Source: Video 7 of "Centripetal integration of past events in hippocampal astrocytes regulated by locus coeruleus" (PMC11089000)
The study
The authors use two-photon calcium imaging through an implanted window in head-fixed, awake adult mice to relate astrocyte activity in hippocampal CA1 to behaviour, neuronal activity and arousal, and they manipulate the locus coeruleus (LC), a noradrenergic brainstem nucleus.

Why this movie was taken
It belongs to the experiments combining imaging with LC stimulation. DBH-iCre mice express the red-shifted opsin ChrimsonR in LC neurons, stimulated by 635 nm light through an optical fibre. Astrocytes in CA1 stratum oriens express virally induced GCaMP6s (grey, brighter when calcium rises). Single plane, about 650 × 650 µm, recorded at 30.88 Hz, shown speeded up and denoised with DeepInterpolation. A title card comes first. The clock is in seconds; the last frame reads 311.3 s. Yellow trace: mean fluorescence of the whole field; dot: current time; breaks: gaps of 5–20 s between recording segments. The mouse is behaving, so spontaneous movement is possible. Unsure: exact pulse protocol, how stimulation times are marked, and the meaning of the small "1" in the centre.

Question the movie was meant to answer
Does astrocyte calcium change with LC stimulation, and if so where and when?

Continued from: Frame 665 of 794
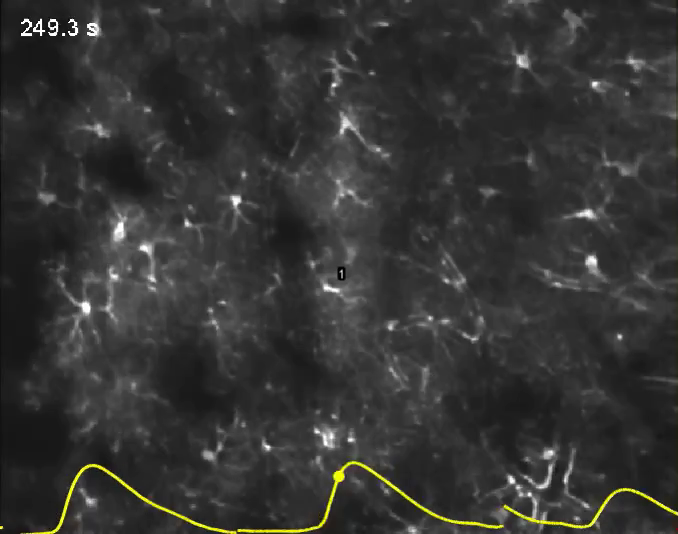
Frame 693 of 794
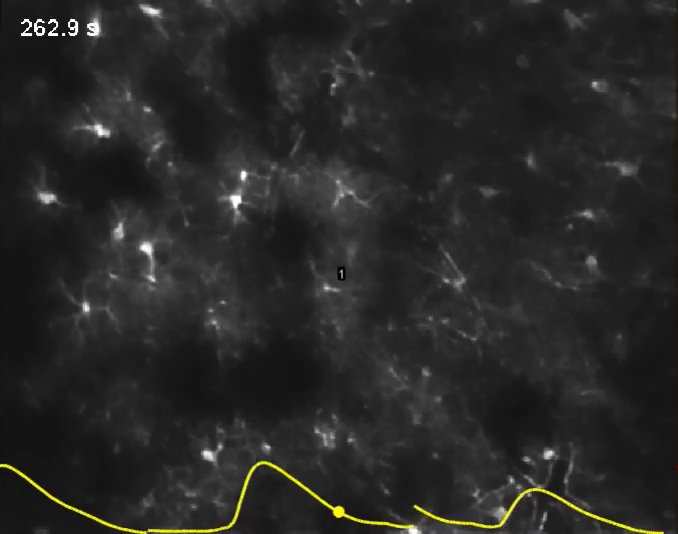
The astrocytes complete the seventh surge and begin clearing it, and the spread in recovery times is especially clear. The field average peaks near 251 s and has about a quarter of its rise left at 262.9 s. By 259.0 s the soma that lit up in the nearly dark upper right has lost about 70% of its rise and a branched cell near the top centre about half, whereas the soma with one thick branch and the pair beside the perivascular lines have lost almost nothing and still glow at 262.9 s. Those lines again strengthen late, by 251.2 s. Fast cells may terminate IP3 signalling sooner or pump calcium harder.

Around the lower-left dark region, haze starts falling by 251–253 s, while the average is at its peak and the far-left astrocyte's soma stays at full brightness. Clearance in some fine-process territories therefore probably begins during the surge. A process within the dark zone and somata at its edge stay visible, which weakly favours low calcium over simple shadowing by a dilated vessel, though both could contribute.

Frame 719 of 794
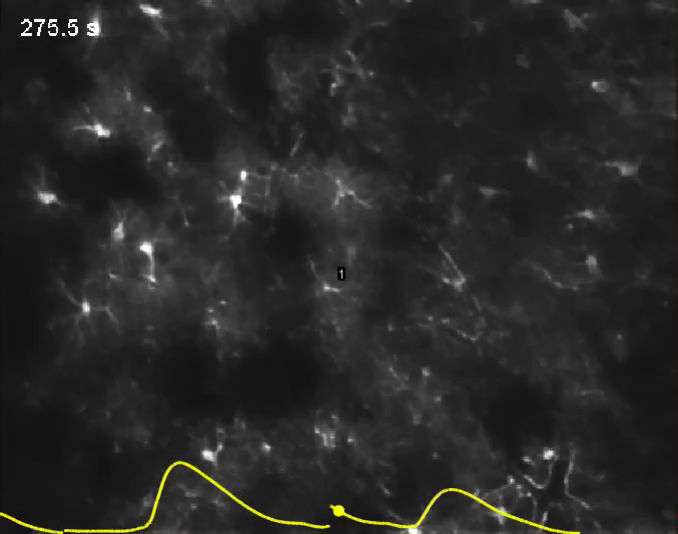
The astrocytes finish clearing the seventh surge, then were probably activated again during the unrecorded gap. From 262.9 to 273.5 s the far-left astrocyte loses its branches and nearly all of its soma signal, and even the slow soma with one thick branch dims. At 275.5 s both are bright again and haze has returned. The field average restarts elevated and falling, close to its level at 262.9 s, with almost exactly the same cells lit. That resemblance suggests the late recovery of another widespread surge, caught about as far into its decline. Spontaneous arousal driving the LC is one candidate: in a recording from this study without LC stimulation, behaving mice show field-wide surges of the same kind. A pulse delivered in the gap is another, and the onset was not recorded. A focus change across the gap may add sharpness, and the endfeet outline the forked vessel more clearly, but would not readily explain a falling average.

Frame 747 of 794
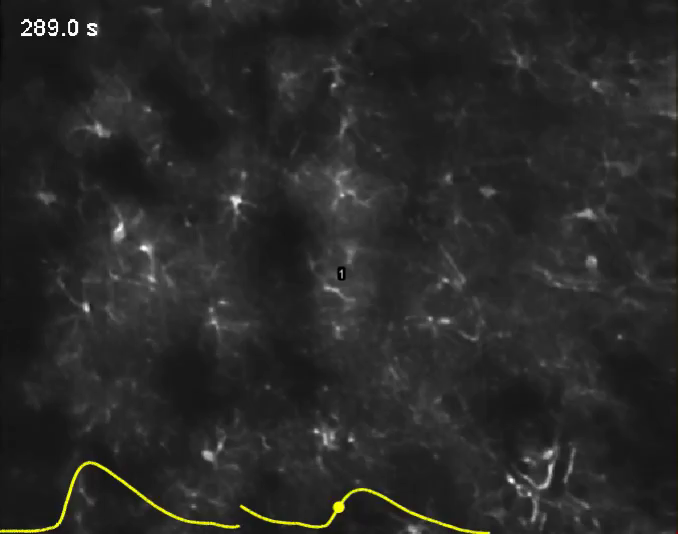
The astrocytes finish clearing the surge that began in the gap, then respond again to the presumed LC pulse. From 275.5 to 286.1 s GCaMP6s fades with no new onset, and the far-left astrocyte loses its branches before its soma, supporting my reading of a late recovery. The square marker appears at 286.1 s at the trough; by 289.0 s the average has risen clearly, though less than at the same stage of earlier surges. This pairing, the eighth in eight recorded surges, again favours LC drive, with startle still possible.

The weaker response is still far-flung: haze returns, long perivascular lines strengthen and a branched cell lights up in the dark upper right. Recruitment is staggered there: two somata active in the previous surge brighten again, while another has barely begun. The central pair of somata, still raised from the earlier surge, shows almost no new rise yet. Incompletely refilled stores, desensitised receptors or spent noradrenaline could weaken a response that starts so soon after another. Endfeet around the forked vessel brighten strongly but change outline, probably partly from denoising at the fast onset.

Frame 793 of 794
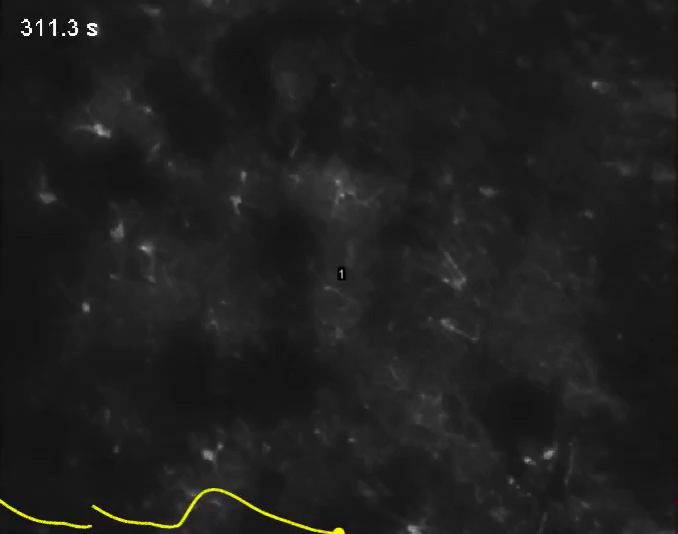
The astrocytes complete their last, smaller surge and clear it slightly faster than before. The field average peaks near 293 s, after a rise about half that of the previous surge and three-quarters of the first five, and ends below its pre-stimulus trough. Half-recovery takes about 6 s, against roughly 8 s for most earlier surges. Because this response began on the falling tail of another, the difference is hard to assign; less calcium release is the simplest reason for the lower peak, but faster removal is not excluded.

Individual cells can still respond strongly: the far-left astrocyte is intense, with extended branches, by 292.9 s, then loses those branches before its soma. Several upper-right somata brighten only after 289.0 s, so recruitment is staggered. Haze sinks and dark territories merge by 303.6 s, leaving scattered somata and perivascular processes.

Overall, all eight recorded surges follow the marker by the same few seconds, even when the marker came early, which strongly supports LC drive, probably through noradrenaline, with cell-specific timing. Opsin-free light controls, movement records and α1-receptor block would be needed to exclude startle or dopamine.

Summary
The locus coeruleus reaches hippocampal CA1 through diffuse noradrenergic axons. In CA1 slices, noradrenaline acting through α1A receptors raises calcium in nearly all astrocytes (PMC11142048), probably by Gq–IP3 release from stores. Here, stratum oriens astrocytes alternated between a dim resting state and eight recorded surges, peaking near 17, 57, 98, 139, 178, 212, 251 and 293 s. GCaMP6s rose within a few seconds in somata, branches, the haze of fine processes and probable endfeet, and cleared over about 15–20 s. Far-apart cells started nearly together, but each kept its own tempo; some somata and perivascular processes joined late or outlasted the haze. The far-left star-shaped astrocyte joined every surge, while its fainter surroundings rose and cleared sooner. A ninth surge probably began unrecorded in the gap before 274.5 s, and the next response was about half as high as the one before the gap. Clock times omit the gaps, so true rest periods were longer.

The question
Astrocyte calcium rose after every presumed LC stimulation. A square marker appeared at the foot of all eight rises (11.6, 51.4, 93.1, 132.9, 172.6, 206.6, 245.4 and 286.1 s), and no other recorded onset spanned the field. Field fluorescence was half-risen about 2.3 s after the marker and peaked after about 6 s. The study's stimulus-triggered average of the same field has the same latency from its time zero, so the marker is almost certainly the stimulation. The sixth pulse came about 4 s earlier in its segment and the surge moved with it. At the peak nearly all of the field had brightened, typically 1.3–1.7-fold, with more than twofold rises in some cells. The movie answers when and where clearly; the route remains open. LC activation also raises dopamine in dorsal hippocampus (PMC11003744), startle and locomotion produce similar global signals in cortex (PMC9352348), and direct light effects or movement are not excluded. In a recording from this study without LC stimulation, similar field-wide surges occur, so such surges are not unique to the pulse.

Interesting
First, in the first four surges haze in left-sided territories ended about 10–20% below its pre-pulse level and partly returned across the gaps; the sixth and seventh lacked this. Fine processes may over-clear calcium, dilated vessels may absorb light, or focus may drift. I am moderately sure of the dimming, unsure of its cause. A calcium-insensitive red fluorophore and vessel-diameter imaging would separate these.

Second, in the star-shaped astrocyte branches and haze led the soma in all eight surges, by roughly half a second, near the limit of the sampling; some other somata rose with the haze. In cortex, locomotion-evoked calcium likewise starts in distal processes and reaches the soma later (PMC10278990). Cells also largely kept their rank from fast to slow, which suggests stable differences in IP3 handling or pumping. I am fairly confident of the order, less so of the mechanism. Faster membrane-targeted indicators and IP3R2 deletion would test it.

Third, long-lasting somata glowed for shorter times as the session went on: the star-shaped astrocyte's bright phase fell from about 19 to 13 s by the seventh surge and 9 s in the last, smaller one, while its branches and haze stayed near 11–16 s until that last surge. Somatic stores or receptors may tire, or focus may drift; the brightest somata saturate the display, and a focus shift disturbed the fifth surge, so confidence is low. Varying pulse intervals while imaging ER calcium and noradrenaline would test it.

